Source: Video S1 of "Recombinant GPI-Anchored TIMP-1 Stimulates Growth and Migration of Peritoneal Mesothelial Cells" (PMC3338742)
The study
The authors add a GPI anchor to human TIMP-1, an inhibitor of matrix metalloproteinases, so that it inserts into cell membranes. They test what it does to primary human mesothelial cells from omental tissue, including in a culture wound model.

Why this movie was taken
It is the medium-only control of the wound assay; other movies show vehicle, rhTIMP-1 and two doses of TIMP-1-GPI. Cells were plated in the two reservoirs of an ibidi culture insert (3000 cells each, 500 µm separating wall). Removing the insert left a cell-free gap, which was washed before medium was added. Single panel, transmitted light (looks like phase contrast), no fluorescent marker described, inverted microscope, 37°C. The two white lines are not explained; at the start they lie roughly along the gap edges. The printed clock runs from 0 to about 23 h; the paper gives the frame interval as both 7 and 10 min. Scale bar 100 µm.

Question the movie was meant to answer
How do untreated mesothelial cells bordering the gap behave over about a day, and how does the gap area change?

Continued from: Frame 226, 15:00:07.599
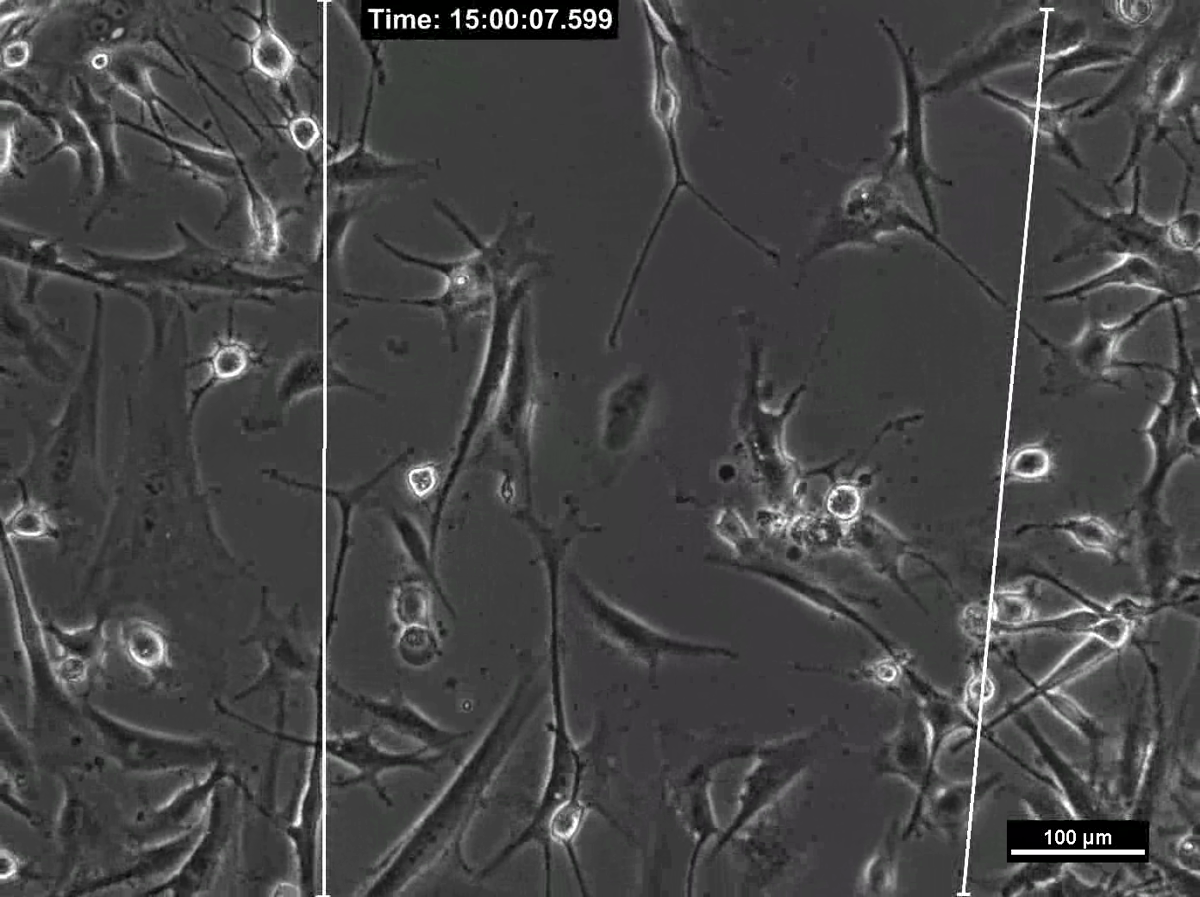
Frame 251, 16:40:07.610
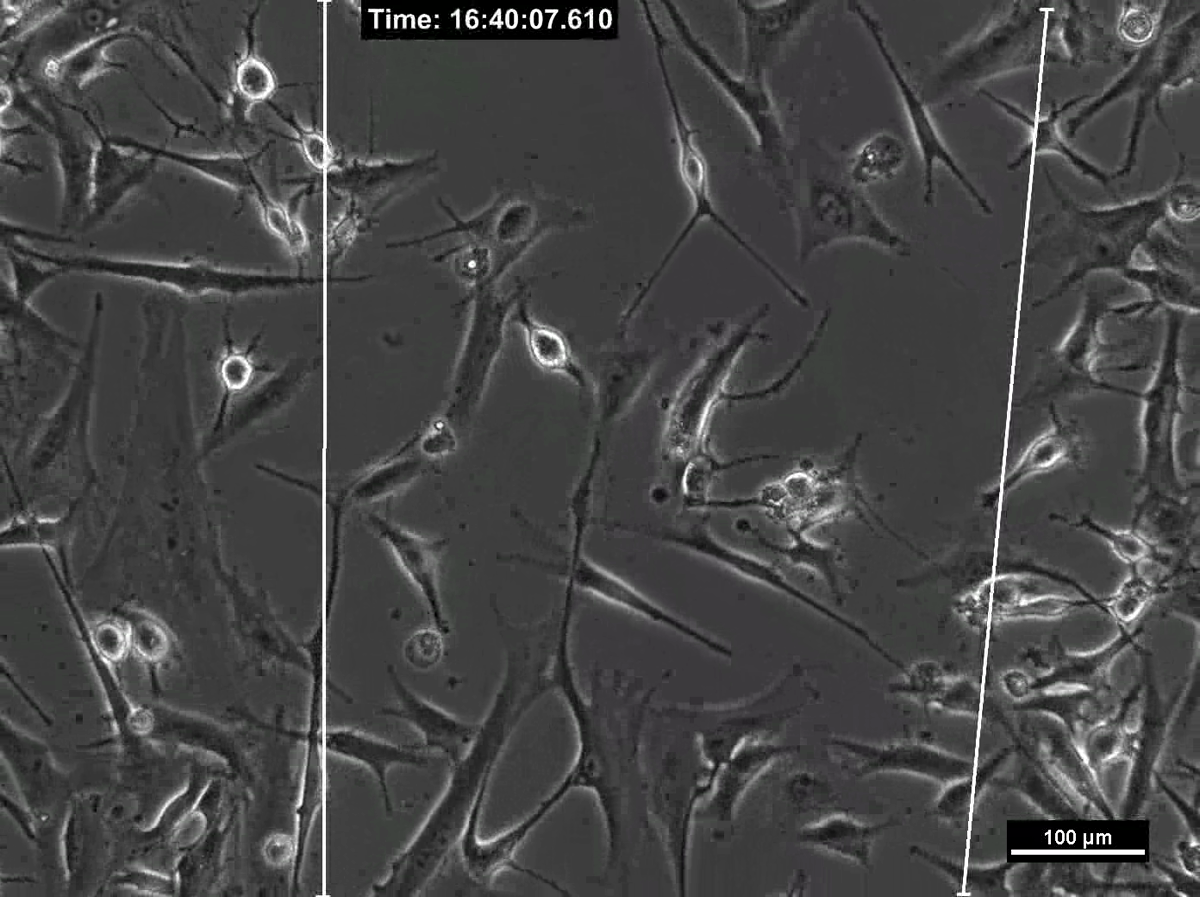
Small rounded mesothelial cells keep dying while adherent neighbours reorganise around them. Two small bright bodies near the crowded border turn dull and pale by 15:30, and one beside the opposite border follows between 16:00 and 16:20, probably through membrane failure. The round cell among the mid-gap debris, once a persistently round border cell, dims by about 15:50 but still shows an arc of bright rim at 16:40, so it may be intact. Debris there becomes a compact clump on a spiky cell, while another granule-laden cell draws apart and grows a long process. Contractile arms probably gather the remains; mesothelial cells can phagocytose, but uptake is not resolved.

Rounding still has different outcomes: a slender cell shortens into a bright body by 15:50 and leaves its partner still bearing processes, while a round cell behind the far border becomes a tailed spindle.

Some cells do gain ground. A long upright cell extends its tip roughly 70 µm, mostly after 16:00, towards a flat mid-gap cell, forming a loose chain. Another flat cell loses a tail over 100 µm long by 16:40 as a granular sphere separates from its body. The gap is crossed by strands, not closed by a sheet.

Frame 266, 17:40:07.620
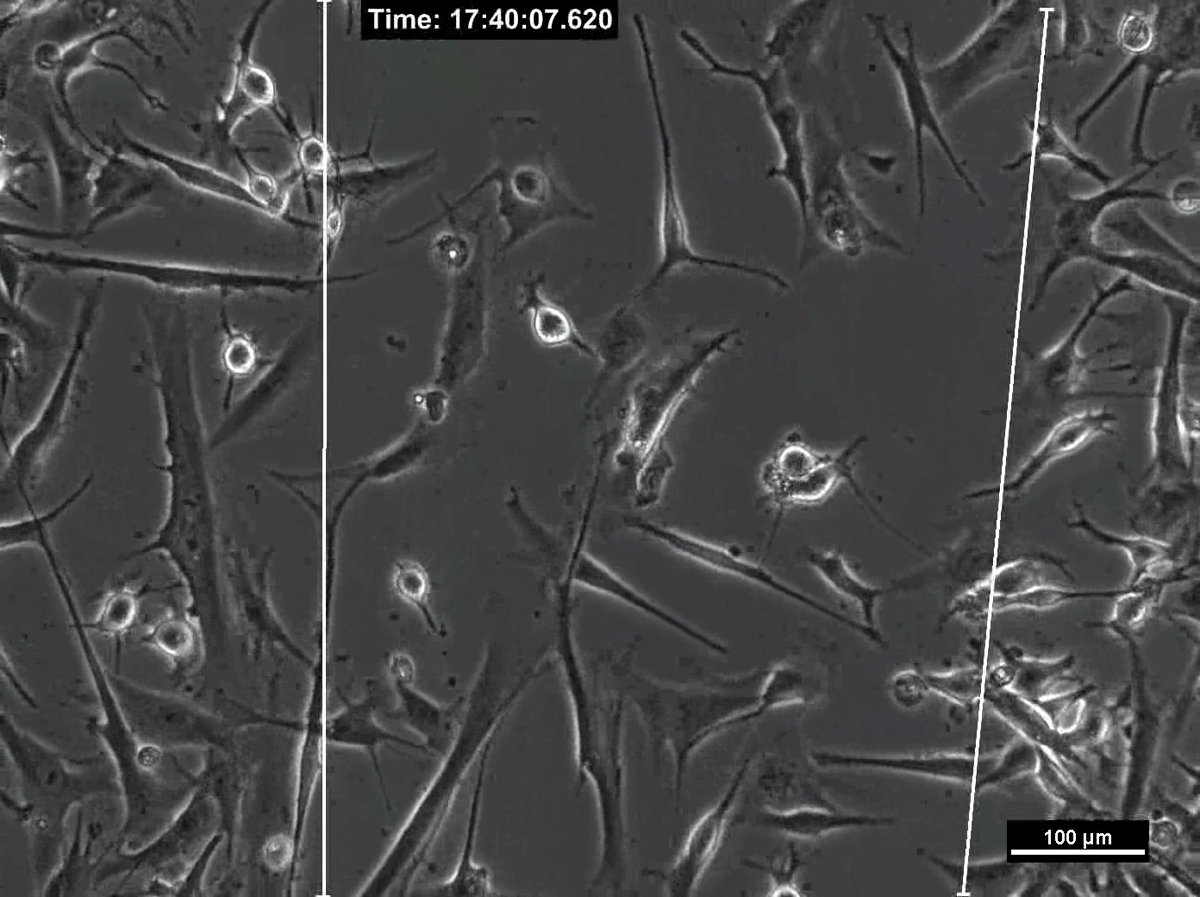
The mesothelial cells are gathering dead remains while losing links that briefly bridged the gap. The granular sphere that had separated from a flat cell is gone from beside it by 17:00, and a similar granular body lies on that cell, probably drawn back by contractile adhesion; uptake is unresolved. The mid-gap clump compacts against its host, while a small attached cell leaves by 17:00 and becomes three-pointed about 30 µm away.

The long upright cell loses its lower side link and draws back from the flat mid-gap cell by 17:10; it re-extends only a thin process, so the chain was unstable. The granule-laden cell also drops its long process by 17:00. Adhesion failure under myosin tension probably explains these losses.

A Y-shaped cell's body moves roughly 45–50 µm towards its fork, along the gap rather than across it, although its arms do not extend; contraction again turns earlier reach into movement, but without closing anything. Near one border, another cell spreads a fresh, thin fan by 17:40. Behind it, two round neighbours separate and sprout processes; one had been round for hours before the other drew in at about 15:10, so they are not sisters from a recent division. A tailed cell in the gap rounds up.

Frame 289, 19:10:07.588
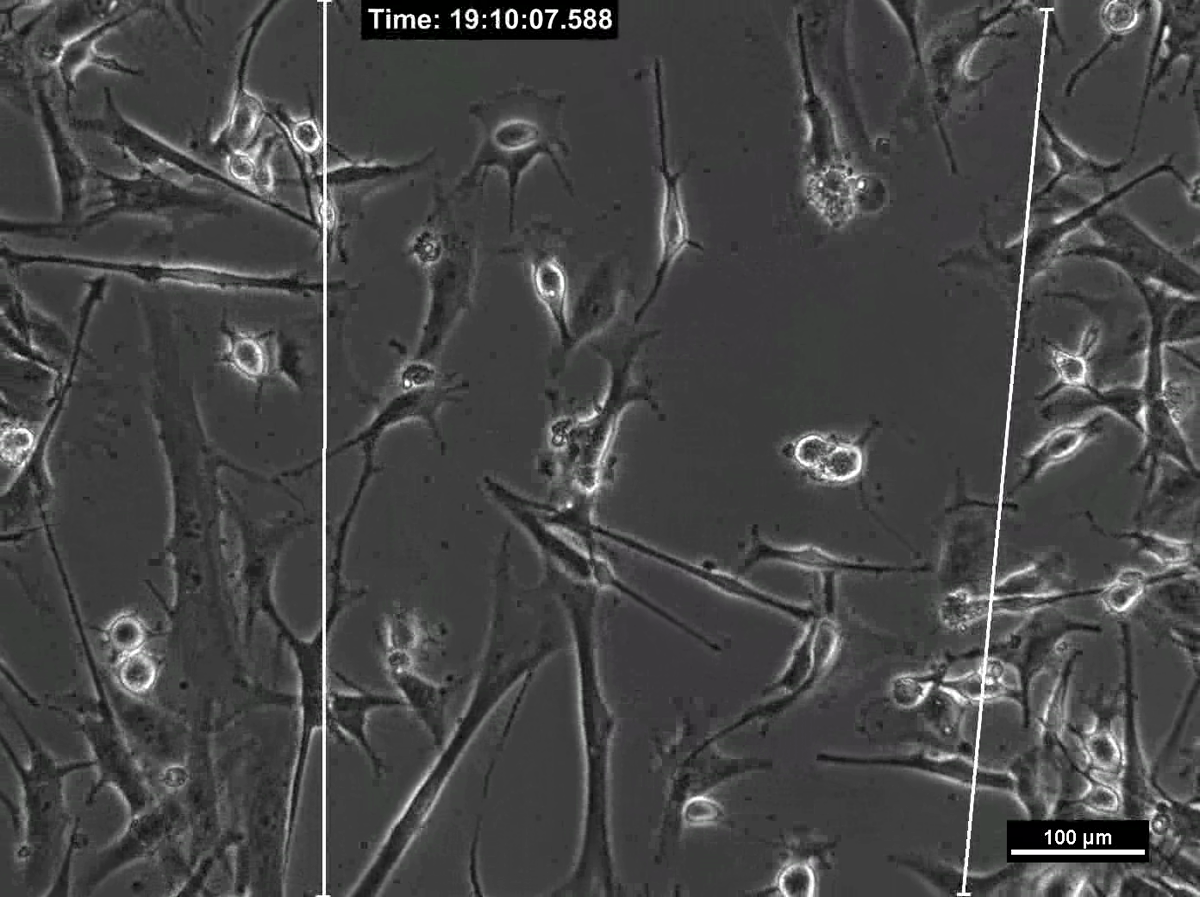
The mesothelial cells are joining new mid-gap chains while others lose their spread shape, so closure still fails. A flat cell elongates after 18:10 and by 18:40 reaches the tip of a long spindle; a process from the cell above meets the same junction. Front adhesion and contraction probably align them, although true junctions are not resolvable.

A star-shaped cell nearer one border moves its body about 35–40 µm into its thin fan, mostly by 18:40. Here protrusion does become movement, but along the gap rather than across it.

The clump's host loses most of its spread form from about 17:50 and draws up against the round cell it carries, leaving two bright round bodies by 19:10. Between 19:00 and 19:10 the upper flat cell abruptly pulls in its spread part and becomes a bright, blebbing body beside the granular sphere it carried; strong cortical contraction or early damage could explain this. A lower spindle also rounds up beside its neighbour, and the Y-shaped cell draws in a side arm.

The two round neighbours behind the border come back together and lose their processes, so their earlier separation was not lasting spreading.

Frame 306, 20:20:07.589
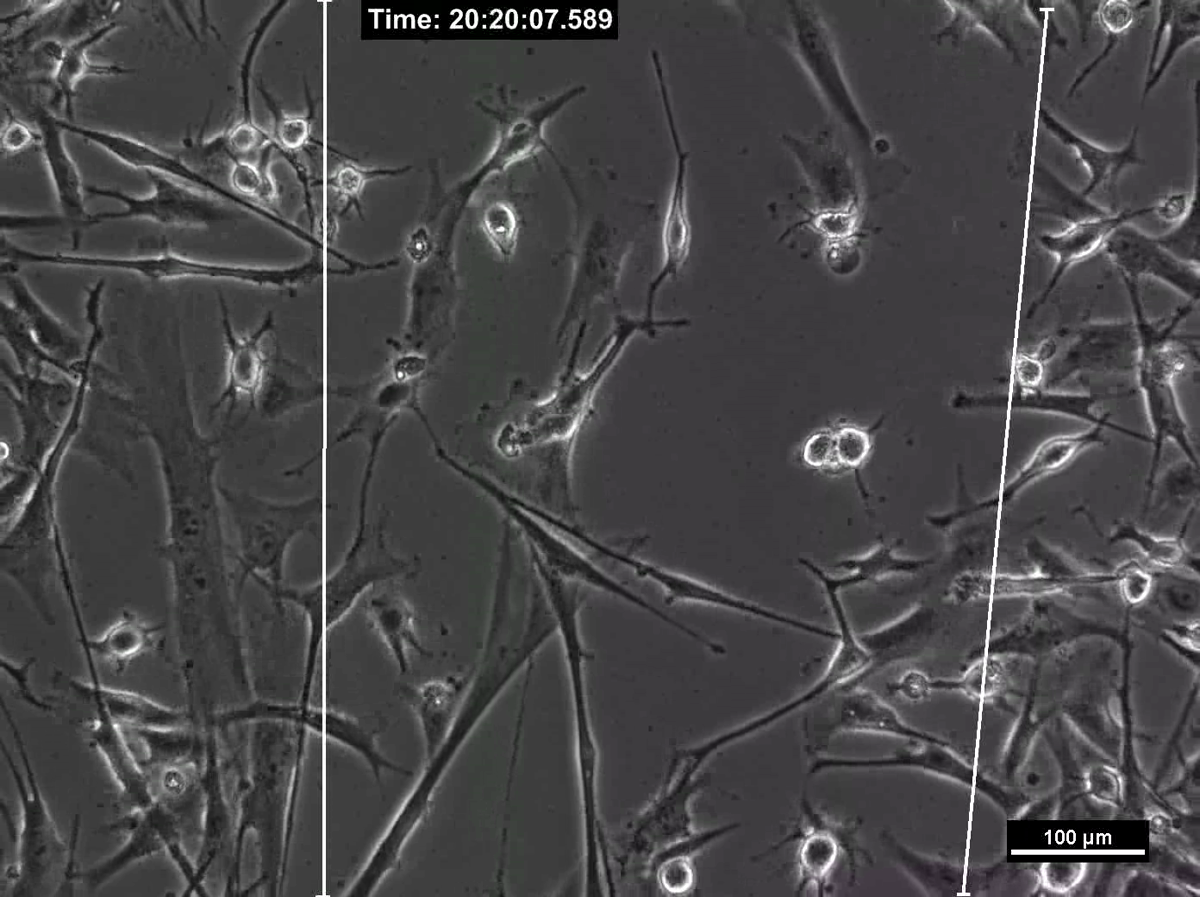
One mesothelial cell recovers from rounding while others assemble a longer, still thin, chain across the gap. The blebbing upper flat cell loses its blebs by 19:20, sprouts spikes from 19:40 and spreads a lamella by 20:20, a pale sphere still attached. It is therefore alive, and reversible cortical contraction followed by actin-driven re-spreading probably explains its collapse better than lethal damage.

The long spindle extends its free tip about 45 µm, mostly after 20:00, to meet a process from a cell near one border. At its other end, a rounded partner flattens toward the opposite border group, so cells now nearly span the gap. Nearby, the debris-laden cell narrows, its arm reaching the upright spindle's tip.

Retraction continues: a border cell collapses its inward arm into a spiky body by 19:30, and a small cell drops its tail and moves roughly 50 µm. The two bright mid-gap bodies stay round. Much of the gap remains bare.

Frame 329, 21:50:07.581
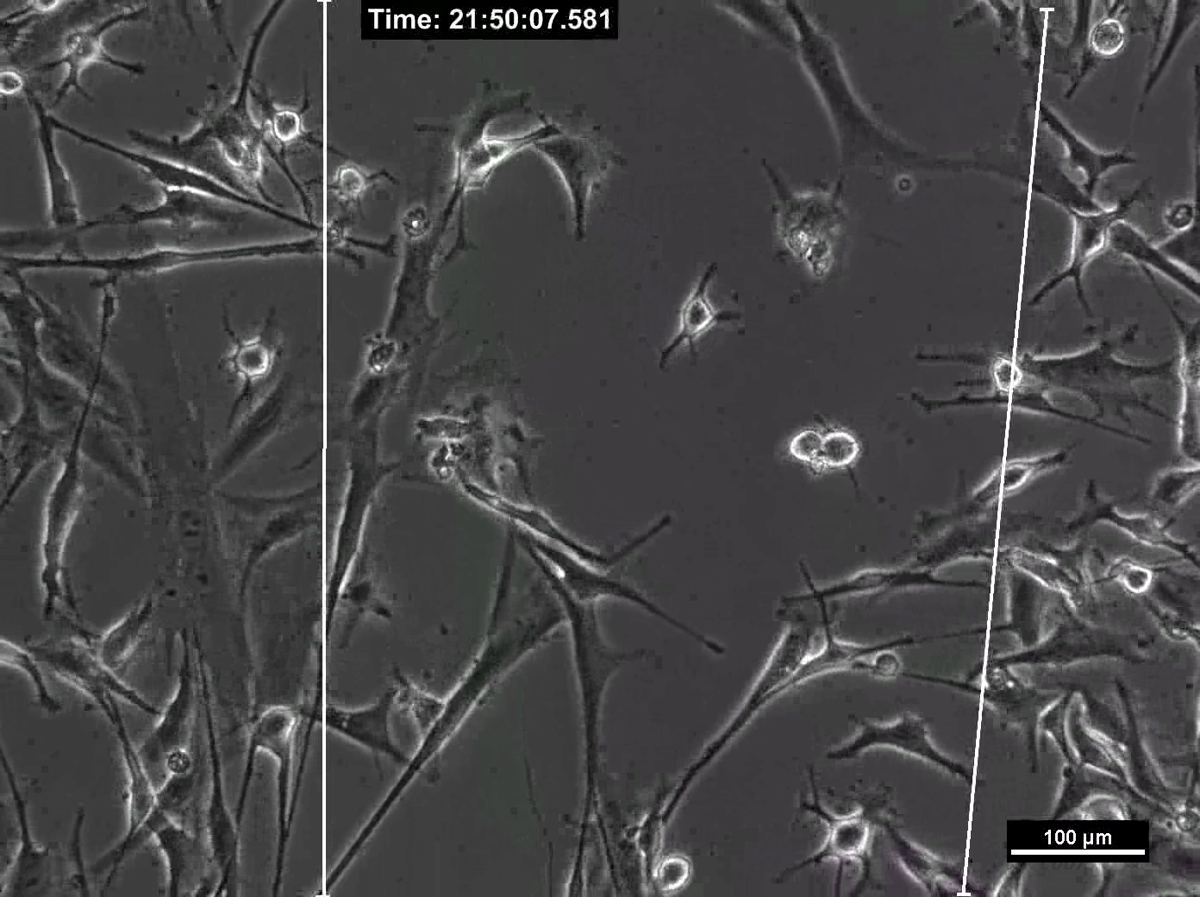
The mesothelial chains that nearly spanned the gap are breaking under tension, so bridging again fails to become closure. Between 20:50 and 21:00 the long spindle loses its far partner and its tip recoils roughly 110 µm; by 21:50 it has only turned a process in a new direction. The debris-laden cell parts from the upright spindle over the same 10 minutes, then flattens. That spindle collapses to a small bright body by 21:20 and regrows short arms by 21:50. A flat neighbour's long tail slips free after 21:20 and shortens about 80 µm in 10 minutes. Recoil this fast fits adhesion failure followed by elastic and myosin-driven shortening.

A replacement link forms elsewhere: a long cell spreads its tip sideways and, by about 21:30, meets a process from the nearby border across roughly 110 µm. The recovering cell flattens further while its pale sphere gives way to granules lying over it; collapse or uptake could explain this. The two bright mid-gap bodies stay round, and the central gap remains bare.

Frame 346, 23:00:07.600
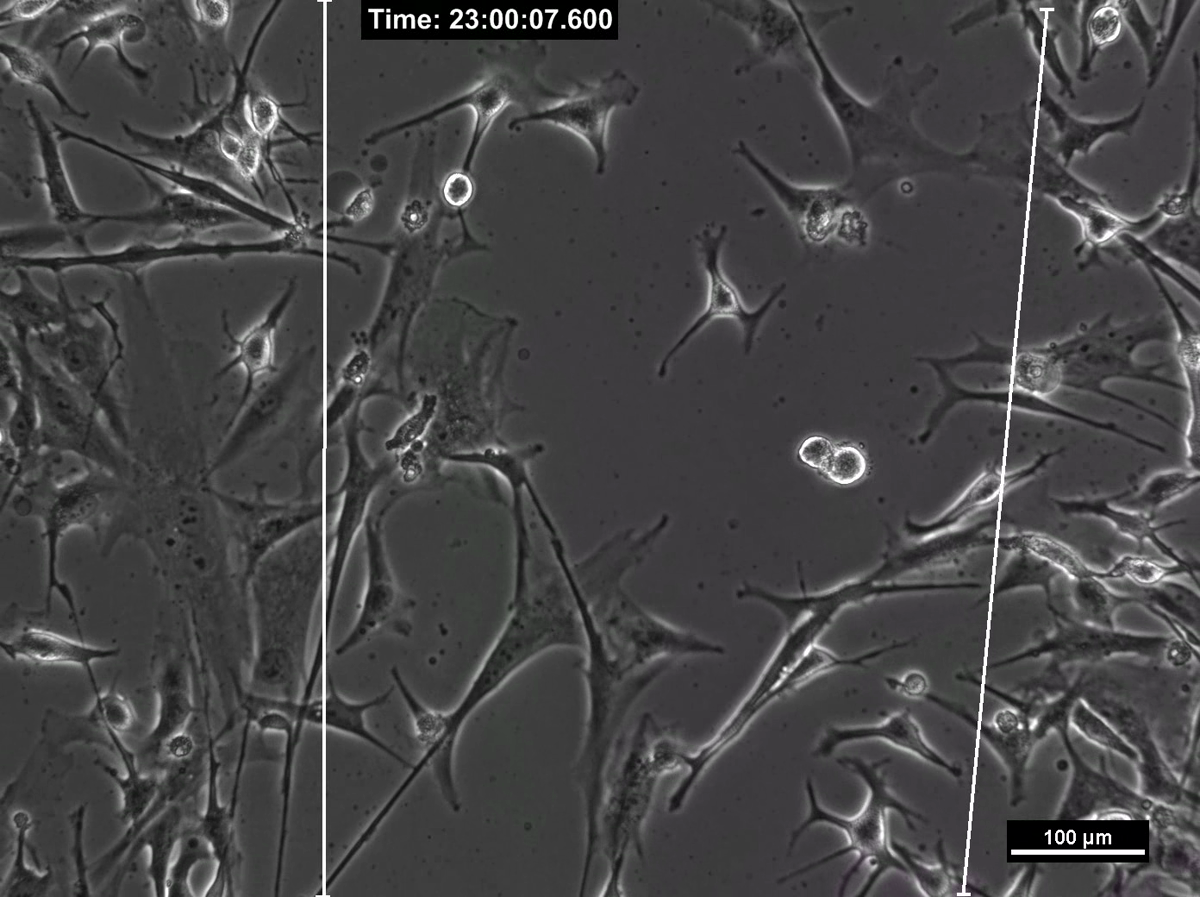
After 23 hours the mesothelial cells have narrowed the gap unevenly but not restored a layer. Roughly 55–60% of the original gap area is still cell-free, hardly changed since about 10 hours, and a largely bare region roughly 300 µm across persists near its middle. Spreading still reaches new substrate: mostly after 22:10, the debris-laden cell pushes a thin lamella about 60 µm outward, probably through branched actin assembly and new adhesions. The clump stays compact at its rear, so gathering has not led to visible clearance. The replacement link near the opposite border holds and broadens. The recovering flat cell polarises with a long arm, and the spindle that collapsed rebuilds a multi-armed shape.

Losses offset these gains. A small cell at one border blebs by 22:00 and shrivels by 22:30, probably apoptosis, while a round border cell opposite turns pale and swollen by 23:00, probably after membrane failure. Near the upper chain, another cell draws into a bright sphere by 23:00, fate unknown. Weak cohesion, unstable adhesion and continuing death, rather than lack of motility, probably limit this untreated culture.

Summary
Mesothelial cells advance by pushing out actin-driven lamellae, anchoring them and pulling the body forward; a layer reseals only if those adhesions and cell–cell contacts hold. Here the cells first retracted throughout both sheets (0:00–0:40), then resumed protrusion at the border from about 1:10, when at least one cell also divided. By 2:50–4:30 they were entering the gap mostly as individuals, the fastest at about 1 µm/min and near mid-gap. Opposing cells came close to meeting by 7:30, but reach rarely became stable cover: processes withdrew, bridges parted (the leader's own at about 11:25) and bodies recoiled, probably under myosin tension. From about 6:20, and more often after 10:00, small rounded cells lost their phase-bright rims and swelled, probably dying, while adherent neighbours gathered the remains. Cover stopped growing after about 10 hours. Thin chains nearly spanned the gap around 20:20 and broke by 21:00. Some rounded cells re-spread, so rounding did not always mean death.

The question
Largely answered for this field. Untreated border cells contract, then migrate singly or in loose strands, with repeated retraction and some death. The cell-free share of the gap falls from about 98% at the start to roughly 70% at 5 h and 55–60% at 10 h, then stays there to 23 h; gains and losses balance, and no continuous layer re-forms. These values come from texture segmentation and shift by about 10 points with the threshold, but the plateau appears at every threshold tried. By the same measure the vehicle field also stays open (about 50% free at 23 h), whereas the two TIMP-1-GPI fields end near 10% free; the rhTIMP-1 field began with a narrower gap and is not directly comparable. One field per condition cannot show typical behaviour, and this movie does not separate migration from proliferation.

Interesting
1. Both sheets retract within 20–40 minutes, far from the edge too. The vehicle and rhTIMP-1 fields do the same, while both TIMP-1-GPI fields stay spread, so a wash or temperature shift shared by all wells is not enough; this medium may fail to sustain adhesion, and the anchored inhibitor may protect it. The retraction is clear, its cause uncertain. Test: replicate fields with serum or matrix added, a ROCK inhibitor, and an inactive GPI-anchored protein.

2. Living cells collect dead remains into clumps (14:40–17:40), and granules remain on cells at 23:00. This could be efferocytosis or only mechanical gathering. Attachment is fairly certain, uptake is not. Test: pH-sensitive labelling of dying cells, annexin V with a membrane-impermeant dye, and phosphatidylserine blocking.

3. A very large, flat cell behind one border persists from 9:40 to 23:00, shifting only about 60 µm; it narrows around 18:20–20:00 and spreads again, while neighbours contract and crawl. It may be senescent: omental mesothelial cells grown to senescence become greatly enlarged (PMC11148043). Its persistence is moderately certain, senescence a guess. Test: single-cell tracking, then senescence-associated β-galactosidase, p16, nuclear and paxillin staining.

